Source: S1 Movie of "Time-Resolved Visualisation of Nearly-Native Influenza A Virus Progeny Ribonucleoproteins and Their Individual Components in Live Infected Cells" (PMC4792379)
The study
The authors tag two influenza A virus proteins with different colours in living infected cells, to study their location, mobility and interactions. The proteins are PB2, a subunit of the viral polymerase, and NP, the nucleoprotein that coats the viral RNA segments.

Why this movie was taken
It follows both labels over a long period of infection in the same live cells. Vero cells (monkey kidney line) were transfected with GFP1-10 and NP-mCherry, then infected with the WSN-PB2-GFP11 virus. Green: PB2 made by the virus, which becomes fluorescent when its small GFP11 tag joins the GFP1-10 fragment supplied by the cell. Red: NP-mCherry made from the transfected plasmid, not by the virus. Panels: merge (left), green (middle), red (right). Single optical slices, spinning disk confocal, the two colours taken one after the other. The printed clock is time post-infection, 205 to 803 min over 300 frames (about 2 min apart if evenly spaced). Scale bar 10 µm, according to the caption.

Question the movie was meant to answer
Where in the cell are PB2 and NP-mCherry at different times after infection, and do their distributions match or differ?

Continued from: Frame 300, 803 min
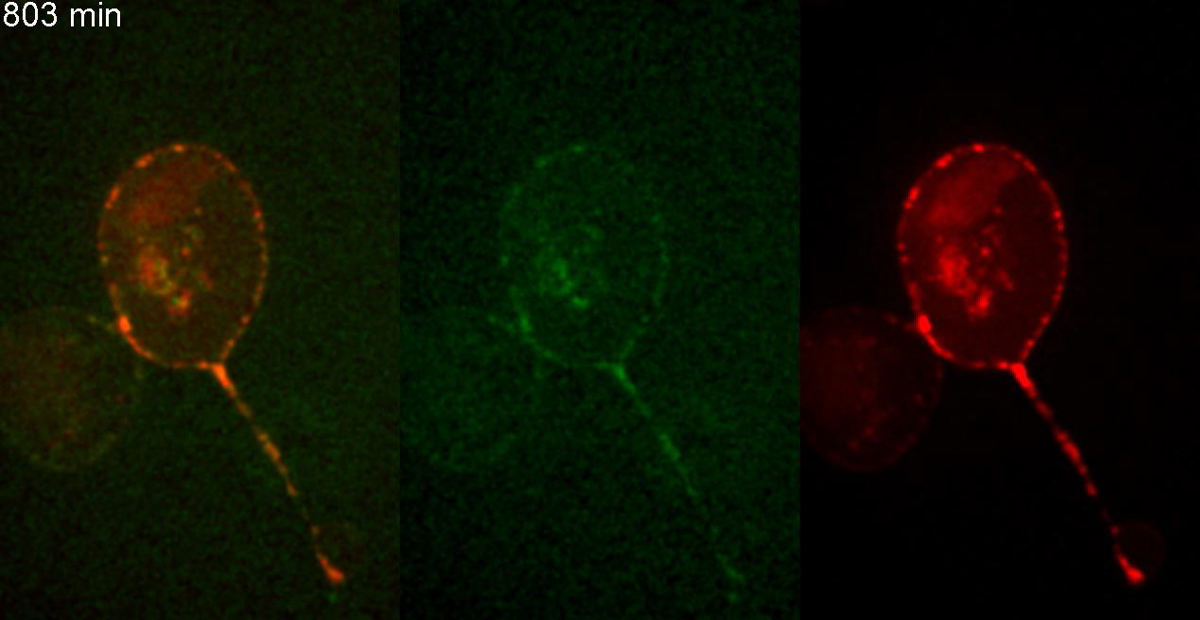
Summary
Influenza builds its RNPs in the nucleus, then exports them for assembly at the plasma membrane. At 205 min two nuclei already hold abundant PB2. Two lobed nuclei rich in NP-mCherry hold little, then gain PB2 until 329 min (edge cell) and about 370 min (central cell), so virus-made PB2 accumulates at different times in different cells. Nucleoli stay depleted of both proteins. The edge cell abruptly loses nuclear confinement at 329-333 min; its NP then gathers from about 350 min into a compact mass that grows, smooths and rounds before the cell lifts off near 491 min. In the central cell, PB2 puncta and NP patches appear around a juxtanuclear hollow by 395-421 min, fitting early vRNP export. Both proteins reach its margin and tail from about 439 min, their fine patterns coincide from 463 min, and NP forms cortical beads with fainter PB2 by 555 min. Its nuclear PB2 falls about 40% between 479 and 555 min while NP stays saturated. Its compact NP store then shrinks gradually, mostly between 595 and 631 min, without a rise in cytoplasmic NP. At 803 min the cell is rounded, with both proteins along its cortex and tail. Budding is never visible.

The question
The movie answers this fairly well for the central cell. Both proteins are nuclear early (205-293 min), nuclear plus juxtanuclear cytoplasm by 399 min, and cortical and in the tail by 555-803 min. Their cytoplasmic match improves with time: at 313-451 min only about a quarter to a half of PB2 puncta sit on NP peaks, above the 4-8% expected by chance, and most of the brightest lack NP; from 463 min about half to three quarters do, and the fine patterns correlate closely by 479-555 min (about 0.75). This is what particles carrying both proteins predict. They still differ in that a few bright PB2 puncta lack NP, the central nucleus keeps NP as PB2 falls, and a late NP body holds almost no PB2, which also shows that NP signal does not leak into the PB2 channel. Plasmid-made NP outside vRNPs could explain that excess. Only a few unsynchronised cells are followed; saturation, focus drift, possible bleaching and sequential imaging limit finer matching. Shared location does not prove interaction or intact vRNPs.

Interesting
1. Nuclear NP is lost in two different ways. The edge cell releases both proteins within minutes, then concentrates NP again in a smooth, growing body: the nuclear barrier may fail and re-form, or chromatin may condense in a dying cell. I am confident of the release, not of its cause. The central cell shrinks its NP store slowly, perhaps mostly by lifting from focus, while a PB2-poor NP sphere swells (657-759 min) and collapses (777-783 min) like a nuclear bleb. Test with lamin and DNA markers, an inert nuclear reporter, z-stacks, a caspase sensor and inhibitor, and uninfected transfected controls.

2. Both proteins concentrate at the contact with the NP-rich cell and along the tail (555-803 min). These could be sites of assembly or vRNP retention, or simply folded or thick membrane; transfer between cells is speculation. The enrichment is clear, its meaning uncertain. Test with membrane, HA and M2 markers, vRNA FISH, correlative electron microscopy, and co-culture with unlabelled cells.

3. Bright PB2 puncta without matching NP recur (373-451, 587-675 and 717-763 min). They could be free PB2, PB2 in mitochondria (WSN carries the mitochondrial form of PB2, PMC5021425), vRNPs with little tagged NP, or autofluorescence. Confidence is low. Test with untagged virus, mitochondrial and Rab11 markers, total-NP staining and vRNA FISH.

